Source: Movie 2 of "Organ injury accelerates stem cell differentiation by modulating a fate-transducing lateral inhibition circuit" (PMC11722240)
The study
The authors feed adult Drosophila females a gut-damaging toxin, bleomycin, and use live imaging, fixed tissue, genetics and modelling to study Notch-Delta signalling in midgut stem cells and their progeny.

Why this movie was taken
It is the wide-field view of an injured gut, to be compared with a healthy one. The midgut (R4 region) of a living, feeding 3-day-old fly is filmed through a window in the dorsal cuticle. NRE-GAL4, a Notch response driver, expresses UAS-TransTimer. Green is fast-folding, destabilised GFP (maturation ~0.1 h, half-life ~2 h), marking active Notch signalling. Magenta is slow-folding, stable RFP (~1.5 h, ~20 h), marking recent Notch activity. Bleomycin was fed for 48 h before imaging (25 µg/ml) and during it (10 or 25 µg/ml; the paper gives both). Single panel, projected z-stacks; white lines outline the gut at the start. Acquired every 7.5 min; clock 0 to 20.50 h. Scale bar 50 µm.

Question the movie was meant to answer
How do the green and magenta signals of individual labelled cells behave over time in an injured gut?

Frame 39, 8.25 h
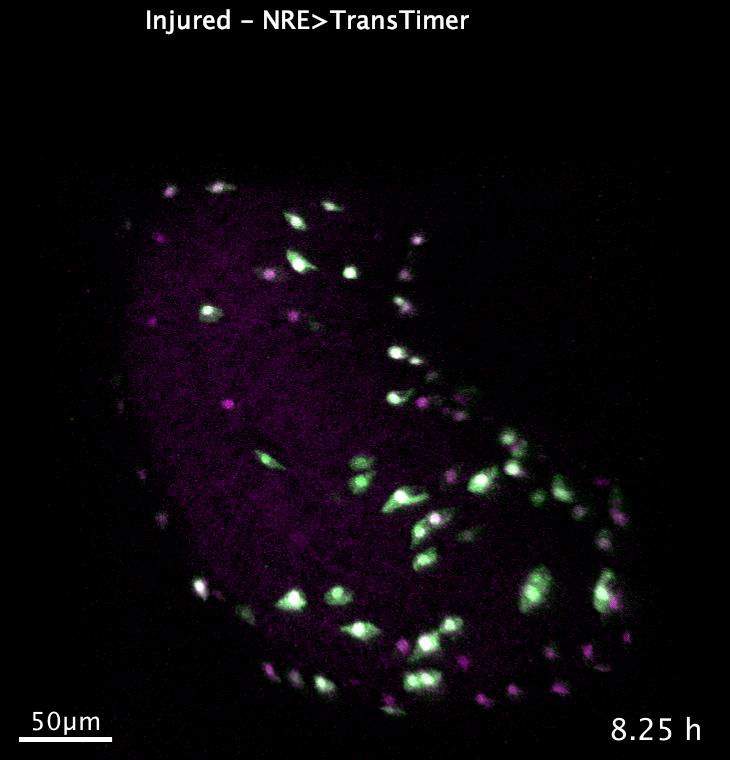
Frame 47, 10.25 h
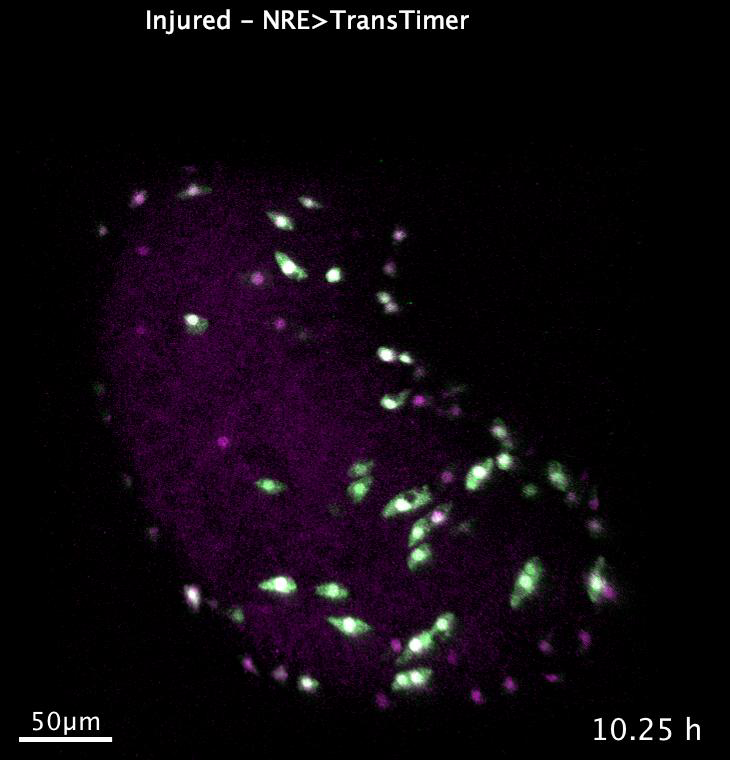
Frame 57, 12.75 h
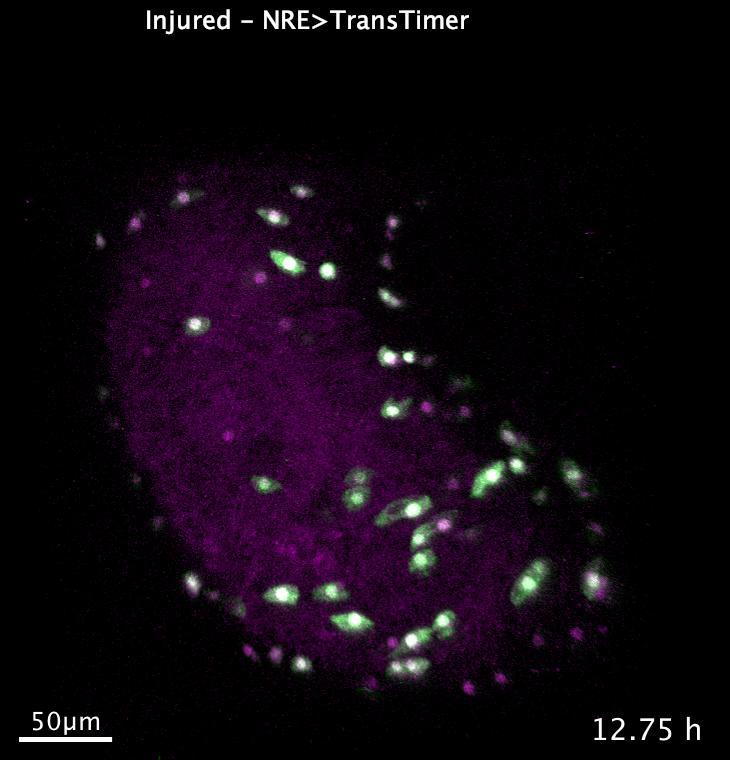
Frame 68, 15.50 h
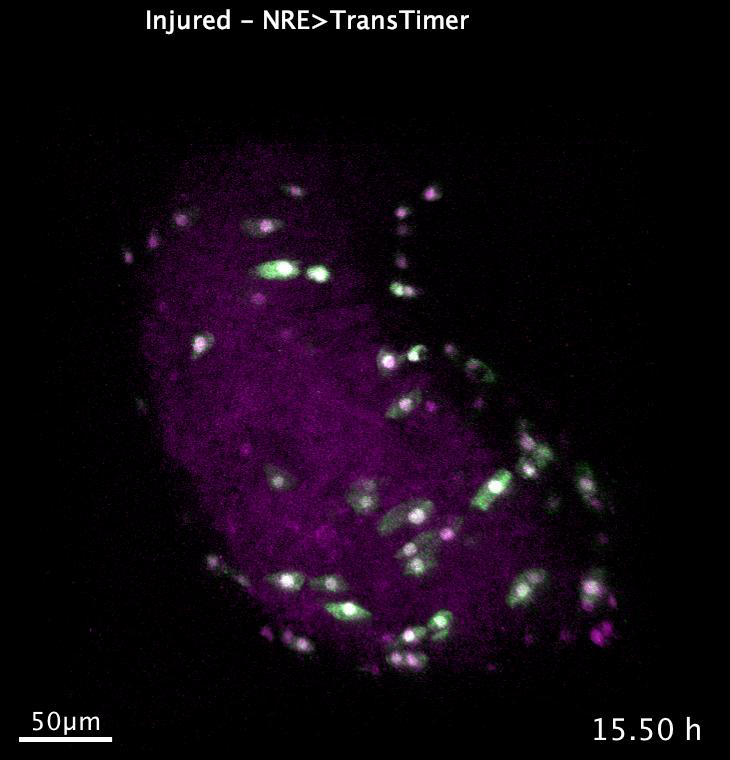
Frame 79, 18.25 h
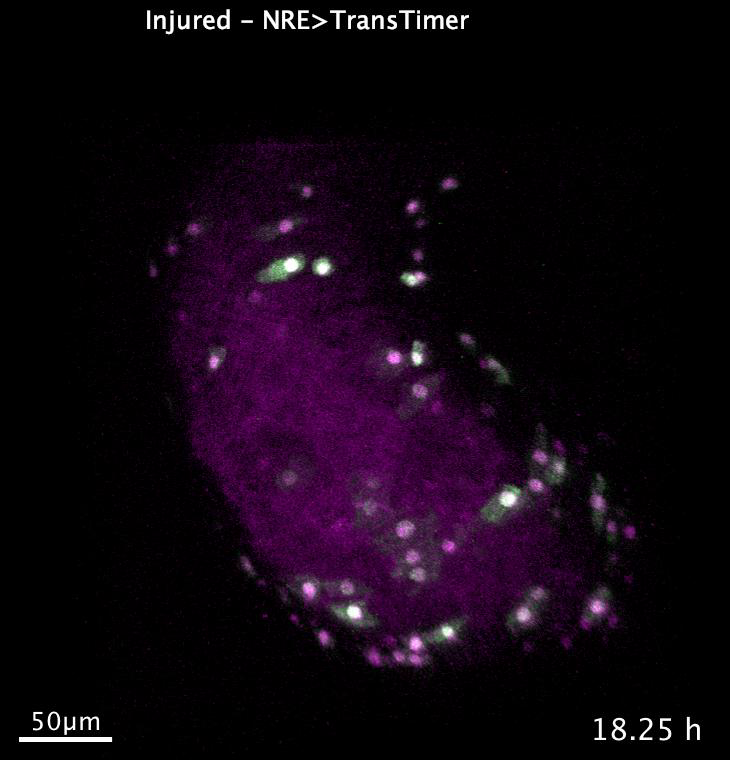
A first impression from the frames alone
One touching cell leaves the Notch-active state without growing, while its partner loses GFP later and spreads. Frames: one core becomes RFP-weighted from about 8.5 h, when its partner is still GFP-rich. The early cell loses its GFP process and ends as a small core, brighter in RFP than the neighbouring cores. The partner joins the broad angular area of faint GFP after 17 h. By eye, the distance between the two cores grows from about 14 µm at 10.25 h to about 22 µm by 17–20 h. Inference: there may be two exits from Notch activity. One is late and goes with growth, as expected of enterocyte fate. The other is early and stays compact, as in an arrested enteroblast, a secretory-type cell or a return to a stem-like state. Concentrated RFP in a cell that does not grow would explain its brightness.

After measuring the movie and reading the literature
One of two neighbours leaves Notch activity earlier
In an injured fly gut, one cell began losing its Notch signal hours before its close neighbour and at first kept a smaller outline, but this is one cell of 25, the size difference shrinks when outlines are measured fairly, and nothing shows that the two cells took different fates.

In the fly gut, a stem cell daughter with high Notch activity is expected to become a large enterocyte. The first reader saw one cell (E) lose Notch activity early without growing, while its neighbour (P) lost it later and spread, and proposed two exits.

What the claim needs first: fate markers and 3D size, which cannot be had from this projection, and repeats, which are missing. Only 1 of 25 GFP-bright tracks shows a reliable early fall, 0 of 4 other movies opened shows the pattern, and in healthy Movie 5 the one asynchronous pair is reversed: the early cell is about 1.3 times broader at matched brightness.

The early loss is real. E and P can be seen side by side from frame 12. E's green starts to fall at about 8 h and is down 40% by 12.75 h, when P is still clipped; P's onset may therefore be earlier than it looks. Bleaching does not explain it, since the field's green was still rising and other neighbours held steady. Core distance grows from 8 to 22 µm, mostly because P moves.

'Without growing' is only partly right. At a fixed threshold E stays at 130-160 µm² to 17 h while P doubles. But E is dimmer. With a threshold set to 25% of its own core, E grows from 112 to 156 µm²; P at the same brightness steps is 176, 208, 272 and 190. E is smaller at each step, but the final gap is modest. The nuclei differ little: E 32 to 32, P 31.5 to 36 µm².

The inference fares worse. E's red brightness is a head start: at least 1.7 times P at 3.5 h, 1.4 times at the end. Among 19 bright cells that fell, timing predicted neither outline nor nuclear change, though with so few early cells this is a weak test. Most fell at 15-19 h, so P's timing may be gut-wide.

The best explanation is ordinary asynchrony, with E ahead. It leaves one point open: a cell that is ahead should spread first, and E is smaller at matched brightness. A stalled or non-enterocyte outcome for this one cell is not excluded.

The source paper states that neighbours differ in reporter pattern and plots decline rates; its supplement 7 is a model without imaging. FlyVAB already reported Notch reporter falling in detached enteroblasts. What is left as new is narrow: in one cell, the fall comes before the visible separation. Z-stacks with Prospero, Delta, Pdm1 and DNA staining would decide it.

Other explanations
1. Compact, stalled or non-enterocyte exit (about 20%). For: E is smaller than P at matched brightness, 112 against 176 and 135 against 272 µm²; nucleus flat; about 18 of 60 long tracks are RFP-weighted with small green outlines when first tracked, though their history is unseen and dimness shrinks their outlines. Against: E does grow by the relative rule, P's nucleus hardly grows either, only 1 of 25 bright tracks does this, Movie 5 is reversed. Needs z-stack and fate stains, which cannot be run here.
2. General rule, early exit small and late exit large (about 5%). Against: in 19 of 25 bright tracks that fall, timing does not correlate with outline (rho 0.18, p 0.46) or nuclear change (rho -0.08, p 0.75); two late fallers shrink in red area (46 to 27, 52 to 35 µm²). Weak test: few early fallers, automatic outlines.
3. Loss of contact causes E's loss (about 10%, can overlap). Against: the fall starts at 8-9.5 h with cores 10-14 µm apart and green continuous; the largest step apart is at about 14-15.5 h. True contact is untested.
4. Tilt or overlap hides E's size (about 15%, can overlap). Projection only; E has a curling side process and P, L and T outlines merge, so P's area also depends on the watershed split.
5. Bleaching or focus loss: unlikely, neighbours stay clipped and R/G changes.
P's late loss coincides with that of most bright cells (16 of 19 fall between 15 and 19 h), so it may not be a property of the pair.

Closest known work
Nearest: PMC8546075 (FlyVAB; opened). Same: a Notch response reporter falls in enteroblasts that have left the stem cell, called reversible, with return to stem cell raised but untested; enteroblasts that become enterocytes enlarge as Notch falls. Differs: intervals of about half a day or more, uninjured young flies for the detached cells, stem cell-enteroblast contact. New here: only that, in one bleomycin-fed gut at 15 min steps, one cell's fall precedes the visible separation from its neighbour.
PMC6277200 (Martin et al. 2018; opened in passages): real-time Notch activation does not correlate with sibling contact; under 6 µm is contact, above 15.5 µm separation, so this pair at 7.7-13.6 µm is 'indeterminate'. About activation, not exit.
PMC6660218 (TransTimer; opened in passages): small high-RFP, low-GFP gut cells were Prospero-positive, but with esg-GAL4, not NRE.
PMC5510897 (abstract only): progenitor contact and speed of differentiation in regeneration.
PMC11722240 (source; opened): asynchrony among neighbours stated.

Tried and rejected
'E does not grow at all': dropped after the matched-brightness test, where it grows about 40%. Red concentration: a head start explains it. Timing-to-size rule: no correlation, also without E and track 40 (rho -0.07, p 0.79). Expulsion of E: mostly P moves. Contact as a fact: not provable in projection. Counts of RFP-weighted cells beside GFP-bright cells (injured 1-8, healthy 1-4 per frame) were not tested against chance and are not used as evidence. First backward tracking before frame 26 failed on the gut shift and was re-seeded by hand; one script failed on a string error and was rerun. Movie 5 areas are given as ratios because its scale bar length was not verified.

